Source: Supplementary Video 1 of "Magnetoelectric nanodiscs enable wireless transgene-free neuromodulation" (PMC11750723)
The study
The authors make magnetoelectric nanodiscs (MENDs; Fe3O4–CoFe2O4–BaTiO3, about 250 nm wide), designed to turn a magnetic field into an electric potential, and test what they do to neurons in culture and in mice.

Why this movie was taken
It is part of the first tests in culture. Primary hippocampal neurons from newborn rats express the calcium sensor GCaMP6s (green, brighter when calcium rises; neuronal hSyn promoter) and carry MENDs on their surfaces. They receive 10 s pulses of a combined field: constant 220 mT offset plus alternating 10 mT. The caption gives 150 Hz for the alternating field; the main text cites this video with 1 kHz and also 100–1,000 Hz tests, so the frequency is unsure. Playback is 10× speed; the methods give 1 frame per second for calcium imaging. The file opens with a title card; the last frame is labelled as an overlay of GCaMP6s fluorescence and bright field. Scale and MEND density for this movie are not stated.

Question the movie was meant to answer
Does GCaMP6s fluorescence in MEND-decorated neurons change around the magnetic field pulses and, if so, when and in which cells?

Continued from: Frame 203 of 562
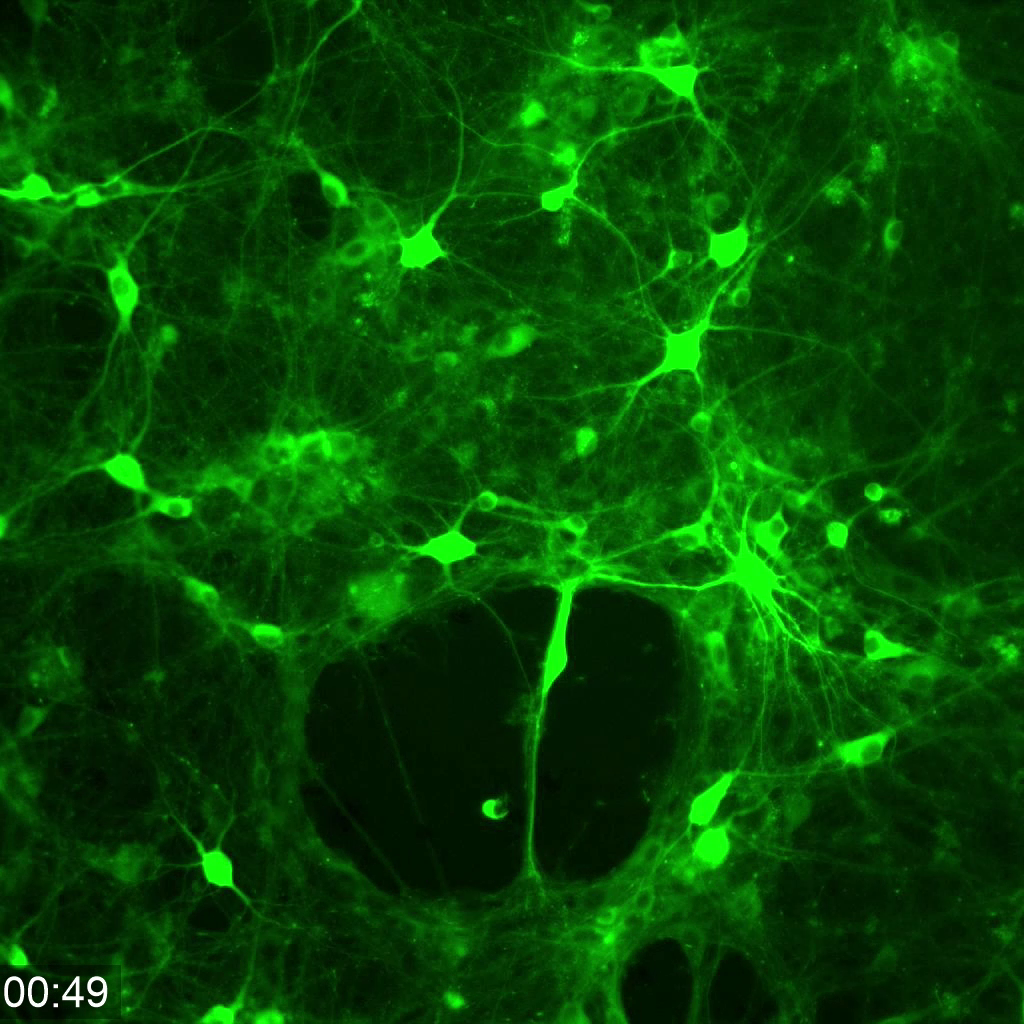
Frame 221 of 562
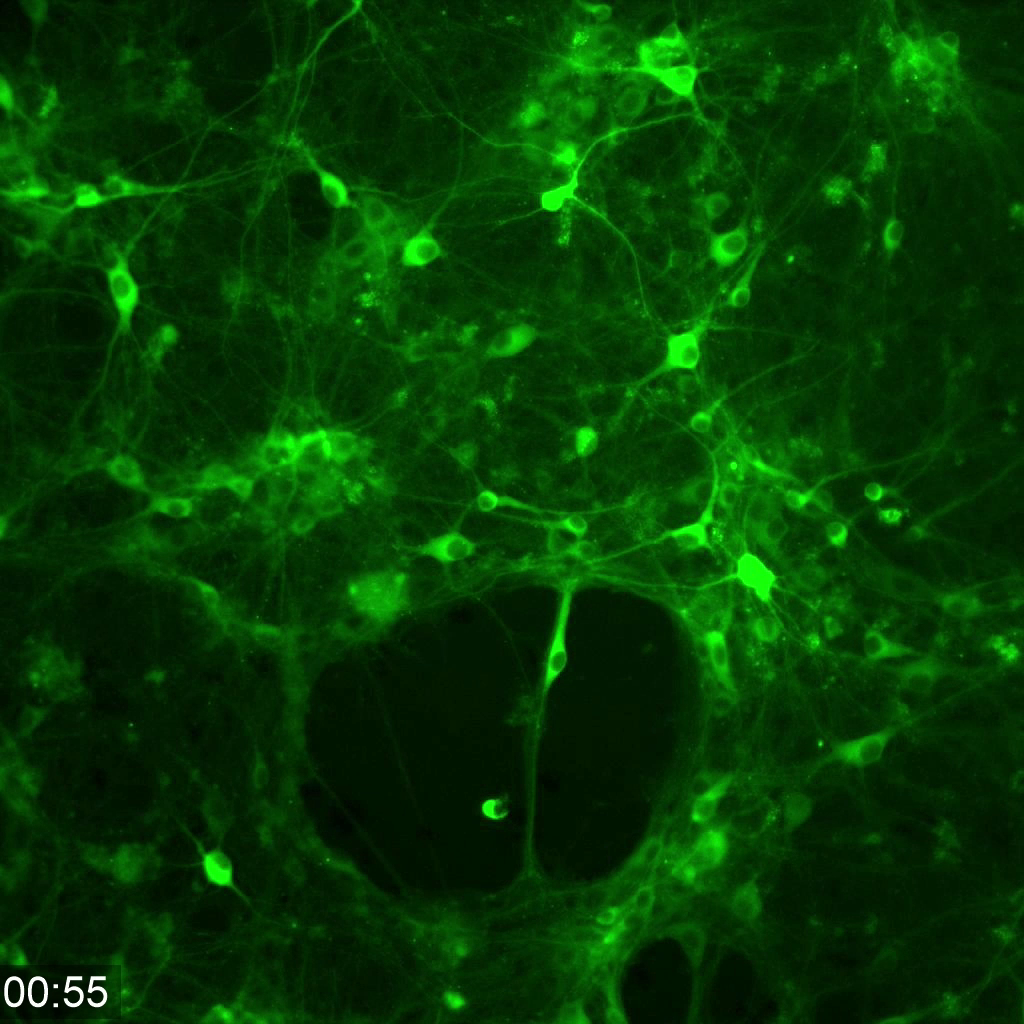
The neurons have cleared most of the burst's calcium and are settling into a quiet state, with no new firing visible and no field marked. Across the field, only about 4% of the extra signal is left by 00:52, but the slowest large somata are still falling: a left-hand chain soma loses most of its remaining excess between 00:52 and 00:55, and the large neuron above the gap's upper right edge is still well above rest. Large somata probably clear late because they took in more calcium and have less membrane per volume, with GCaMP6s's slow calcium release adding to the tail. By 00:55 many somata again show a dim nucleus inside a bright rim, including the one in the bundle crossing the gap, so its long saturation was a slow recovery rather than lasting overload.

The many-branched neuron beside the gap has lost the signal in most of its dendrites, yet its soma still glows throughout. Its dendrites have probably recovered, while the soma may hold calcium longer, carry more GCaMP6s or have reporter in its nucleus; its display signal is clipped, so a dim nucleus could also be hidden.

About 11 s after the peak, the network has not re-ignited, which fits post-burst synaptic depression or inhibition, though simple lack of drive would look the same. The next pulse would therefore meet calmer cells, making a response easier to see.

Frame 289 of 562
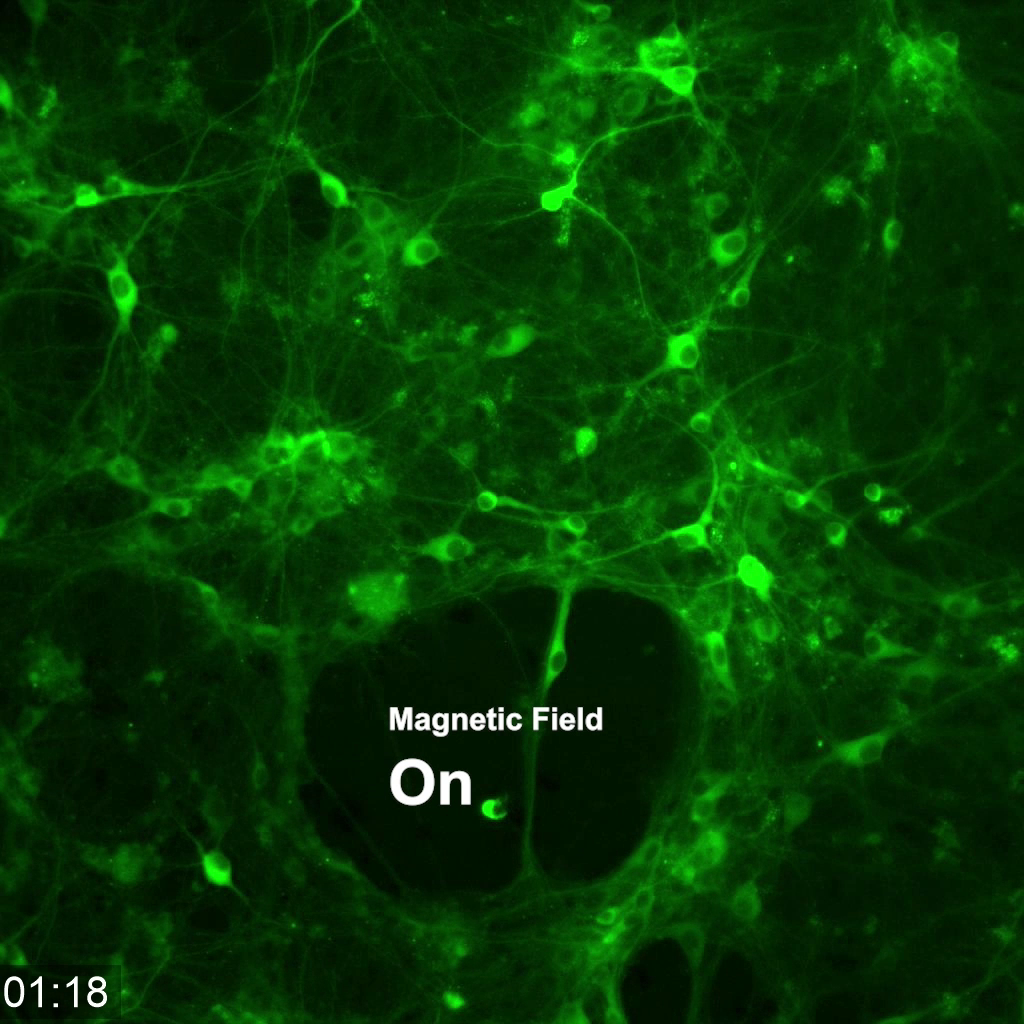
The network stays calm for more than 30 s after the burst, then passes through most of a second marked pulse, which begins at 01:10, without a visible response. Many somata dim slightly further from 00:55, a sign of late calcium clearance with perhaps some bleaching. At 01:07, before the label appears, the neuron above the gap's upper right edge brightens with its proximal dendrites; a little under half of its somatic rise remains at 01:10, and it is near baseline by about 01:13. Its neighbours do not follow. This cell was among those rising in the first second of the large burst, yet its firing alone does not recruit the network, so it is probably a well-connected neuron rather than a sufficient trigger.

With the field on from 01:10 to 01:18, somata, neurites and the bundle hold or continue down from their earlier GCaMP6s level. These cells have had about 26 s to recover, so lingering synaptic depression is a weaker explanation for the lack of an immediate response; subthreshold or slowly building depolarisation remains possible, as does no effect. The many-branched neuron's soma still glows throughout, now more consistent with high reporter content than slow clearance.

A burst soon after this pulse would repeat the earlier timing and strengthen the case for a delayed effect.

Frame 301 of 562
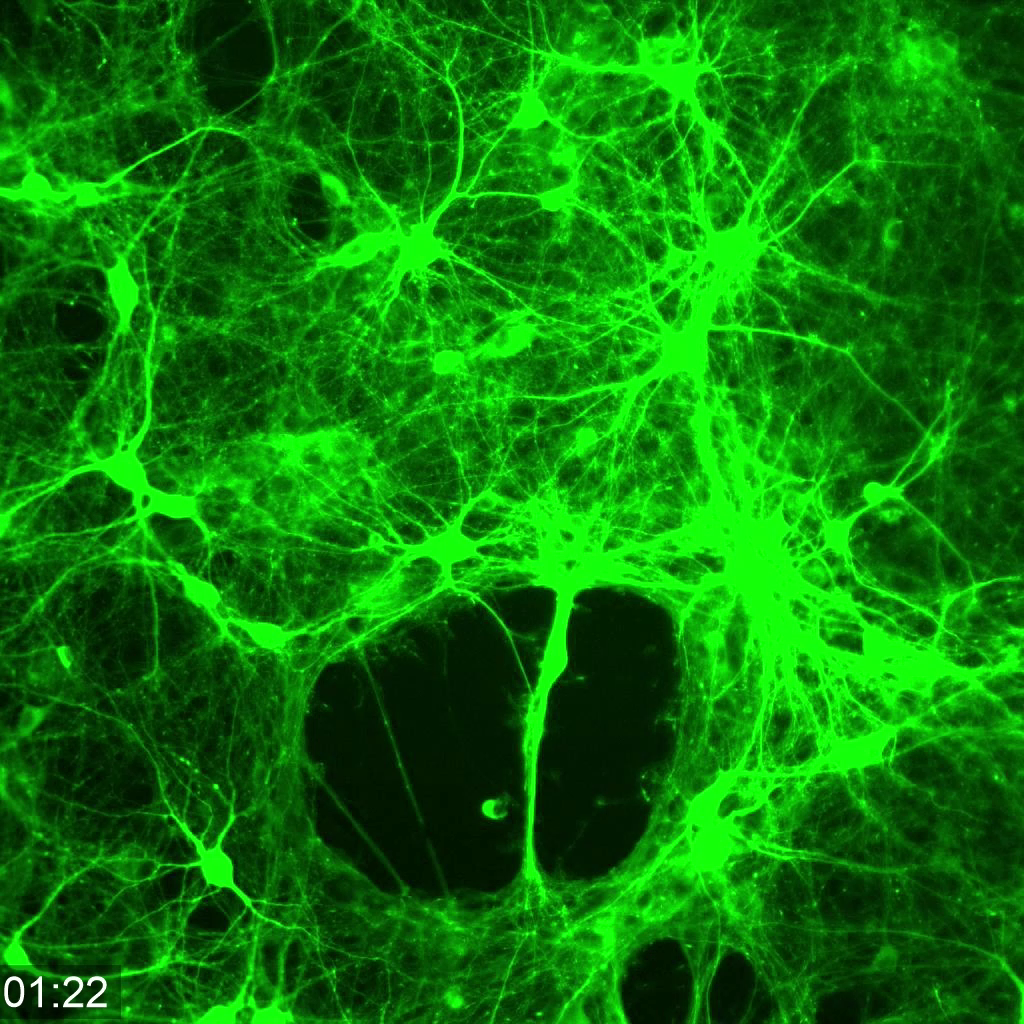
The network fires a second culture-wide burst, this time before the marked pulse ends. At 01:19, GCaMP6s rises over about three-quarters of the field, most strongly in the many-branched neuron beside the gap and its dendrites, neurons above the gap, the bundle and the left-hand chain. By 01:20 nearly every arbor has joined, probably through recurrent glutamate excitation, and the signal holds its peak at 01:21, after the label has gone. By 01:22 fine neurites are dimming, so calcium clearance already exceeds entry there while somata stay saturated. The rounded cell in the gap again barely changes.

Onset with the field still on argues against field offset as the trigger, an option raised after the first burst. The two large bursts start about 12 and 9 s after pulse onset, which could reflect slowly building depolarisation; they are 37 s apart, close enough to the 40 s pulse spacing that a spontaneous rhythm could look the same. The pattern of first-second brightening is almost identical in the two bursts, so they recruit the same ensemble, and again not the cluster process that fired at 00:20. Excitable, densely connected neurons could set this pattern, or perhaps more nanodiscs on some of them. The many-branched neuron's recruitment shows it is a functioning cell.

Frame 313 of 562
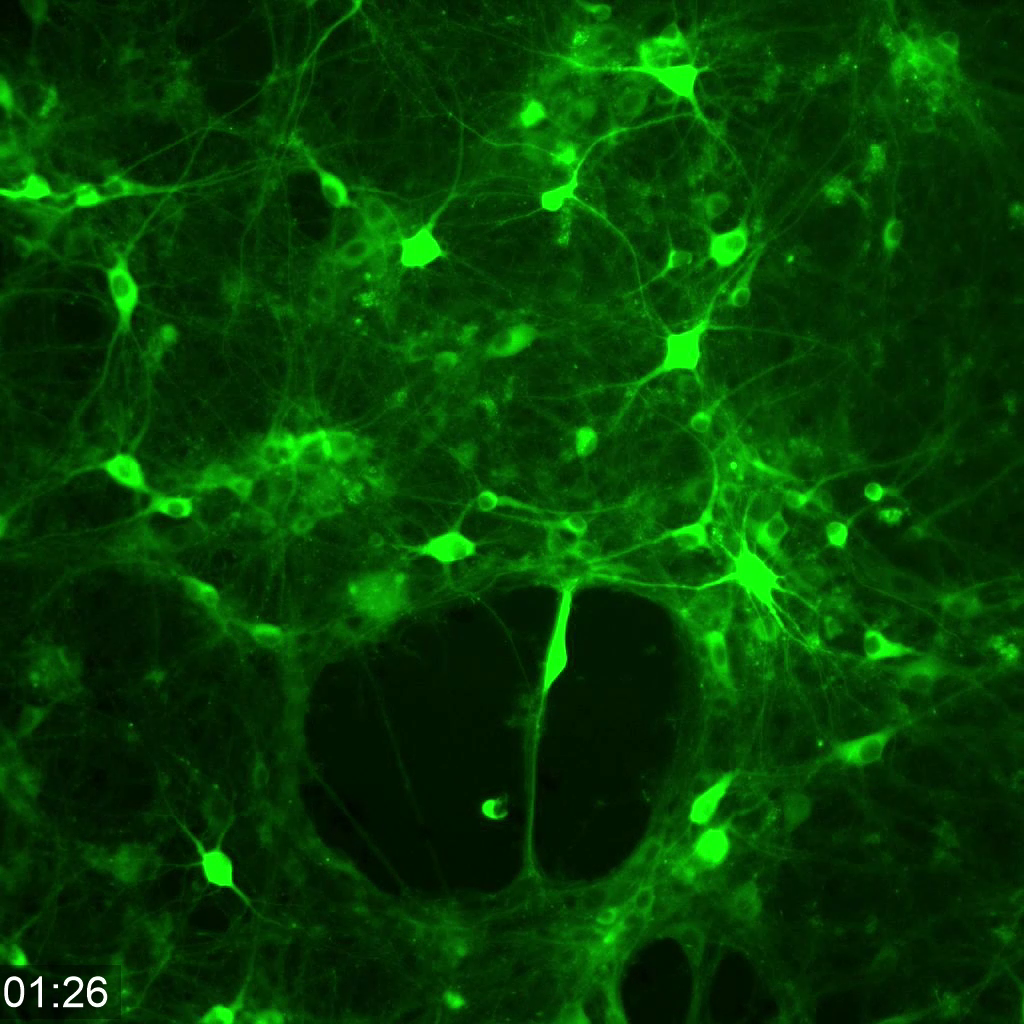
The neurons are clearing the second burst's calcium without firing again as a network, and no field is marked. The fall is steepest between 01:22 and 01:24, when the mesh of fine neurites and most dendritic arbors beside the gap fade, then slows through 01:26. This fits pumps and exchangers losing speed as calcium drops. In the neuron in the bundle, the thin lower process dims while the soma and thick upper dendrite stay saturated, so clearance differs within one cell, probably with compartment size.

Several somata, including some in the left-hand chain, already show dim nuclei again, while the many-branched neuron and the bundle soma lag as they did after the first burst. This repeated order suggests stable cell properties, such as geometry, buffering or reporter content, rather than injury from the pulse. The rounded cell in the gap holds steady. Similar recovery says little about what triggered either burst, so the next pulse's timing remains the test.

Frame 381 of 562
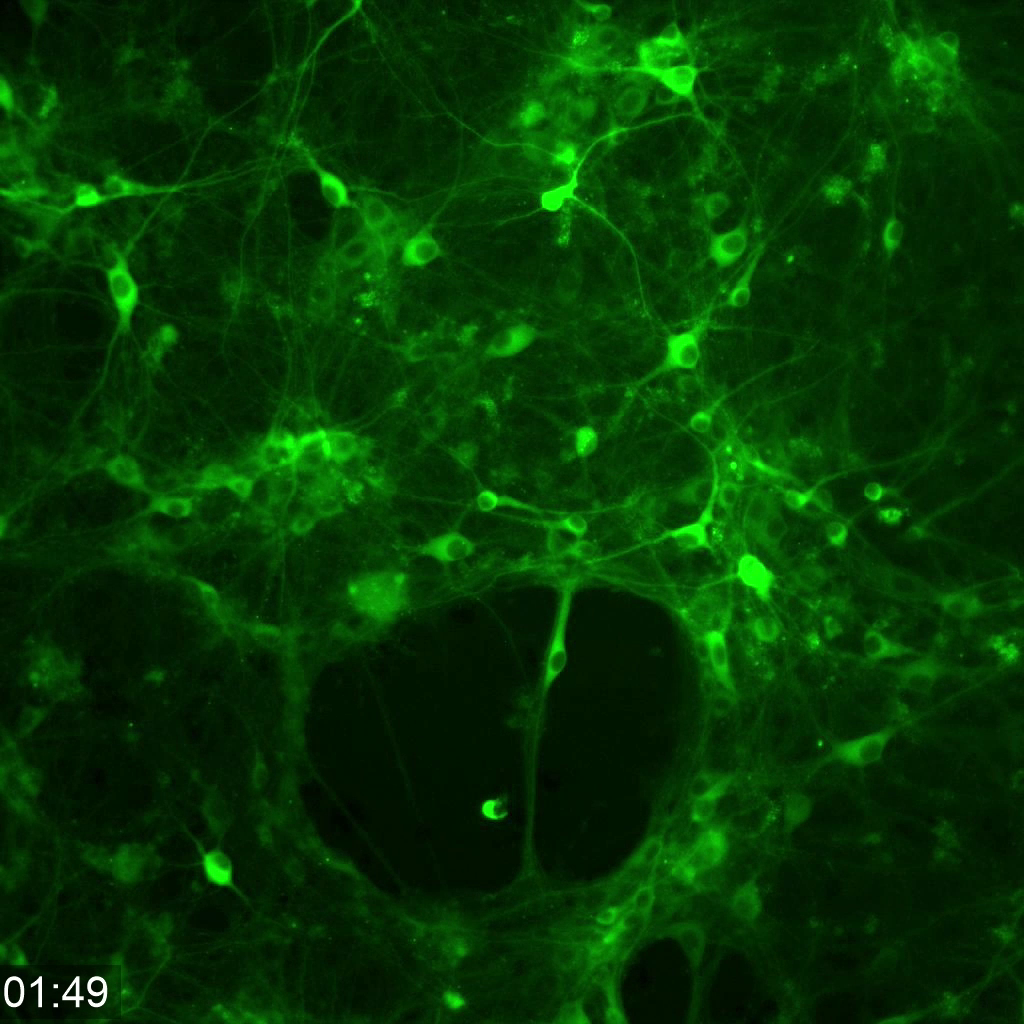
The neurons finish clearing the second burst's calcium within about 10 s of its peak, with a few large somata taking longer, then stay mostly quiet with no field marked. By 01:30 the bundle soma and many others again show dim nuclei, and the two neurons beside the gap's lower right edge have dropped from saturation to a weak signal. One neuron breaks the quiet: at 01:36 a soma above the gap, close to the cell that fired alone at 01:07, brightens within a second and fades over the next 4–5 s, without recruiting its neighbours. It had joined both large bursts, so its spontaneous firing shows again that one active member does not ignite the ensemble. Elsewhere the large somata change little to 01:49, so calcium entry and extrusion are probably back in balance.

The many-branched neuron loses nearly all its dendritic signal yet keeps a bright soma, as after the first burst, which again favours high reporter content there.

No population burst, large or small, occurs in this stretch. About 30 s without re-ignition fits large bursts needing the field, but the earlier 37 s interval means a spontaneous rhythm is not excluded. The next pulse meets a recovered network.

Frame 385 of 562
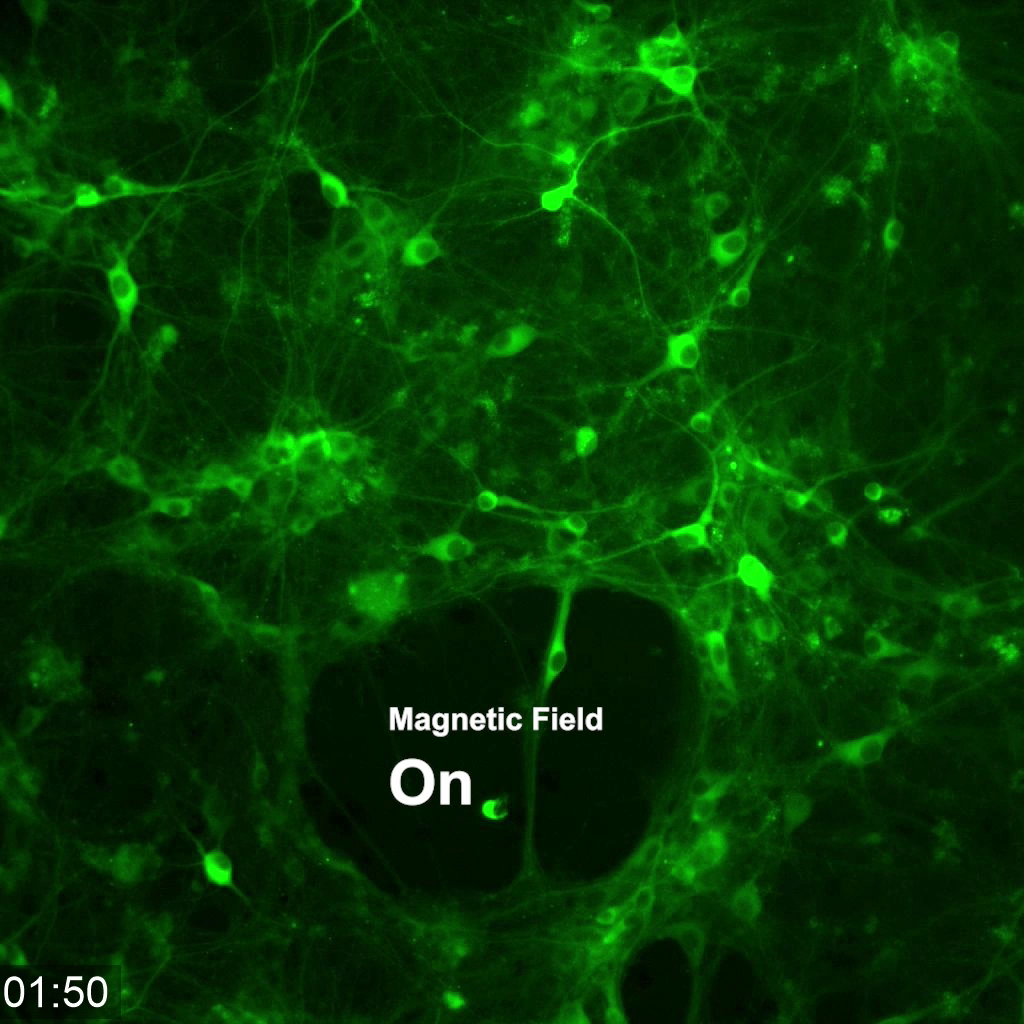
The neurons enter a third marked pulse at rest, and its first moments bring no visible calcium response. As the field label appears at 01:50, somata, fine neurites, the bundle and the many-branched neuron keep their 01:49 GCaMP6s level. An immediate, strong depolarisation of many cells is therefore unlikely, though at most about a second of field has been sampled, and a small or just-starting rise could be missed. The cells and bundle also hold their positions, so switching on the field does not visibly jolt the culture; finer forces on the membrane remain possible.

The quiet onset matches the two earlier pulses, whose large bursts came roughly 12 and 9 s after onset. The same lags would place a burst near 01:58–02:02, whereas repeating the 37 s interval would place it near 01:56. These times are close, so even a burst on time would only modestly favour slow, field-driven depolarisation over spontaneous rhythm.

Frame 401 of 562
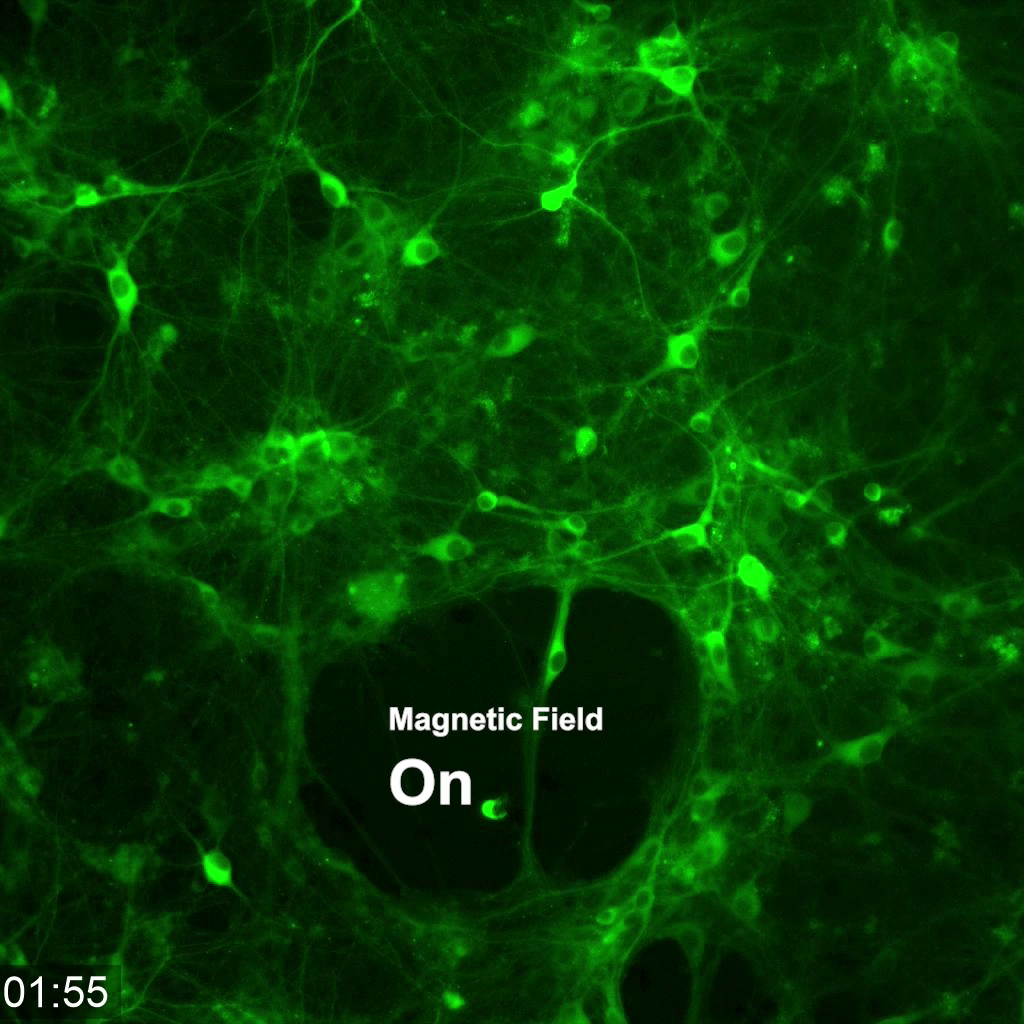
The network still does not burst in the first 4 s of the third pulse, but two separate neurons show small calcium transients. At 01:52 a soma well above the gap brightens, peaks at 01:53 and fades only slowly. The spindle-shaped neuron in the left-hand part of the culture begins at the same time and peaks at 01:53 in its soma and in the fine processes below it, the processes clearing first. Short runs of spikes admitting calcium would produce this. Neither cell ignites its neighbours. Both had joined the two large bursts.

A modest field-driven depolarisation could have pushed two excitable cells over threshold 2–3 s after onset, and neither earlier pulse began this way. Yet single neurons also fired at 00:18, 01:07 and 01:36 without a marked field, so the events are only slightly above spontaneous background, and shared synaptic input could time them together.

By 01:55 the process below the left-hand cluster and neurites on the gap's right and lower rim have begun to brighten, the same pathway that fired at 00:20. The bundle and many-branched neuron stay at rest, so this pulse again lacks an immediate widespread response.

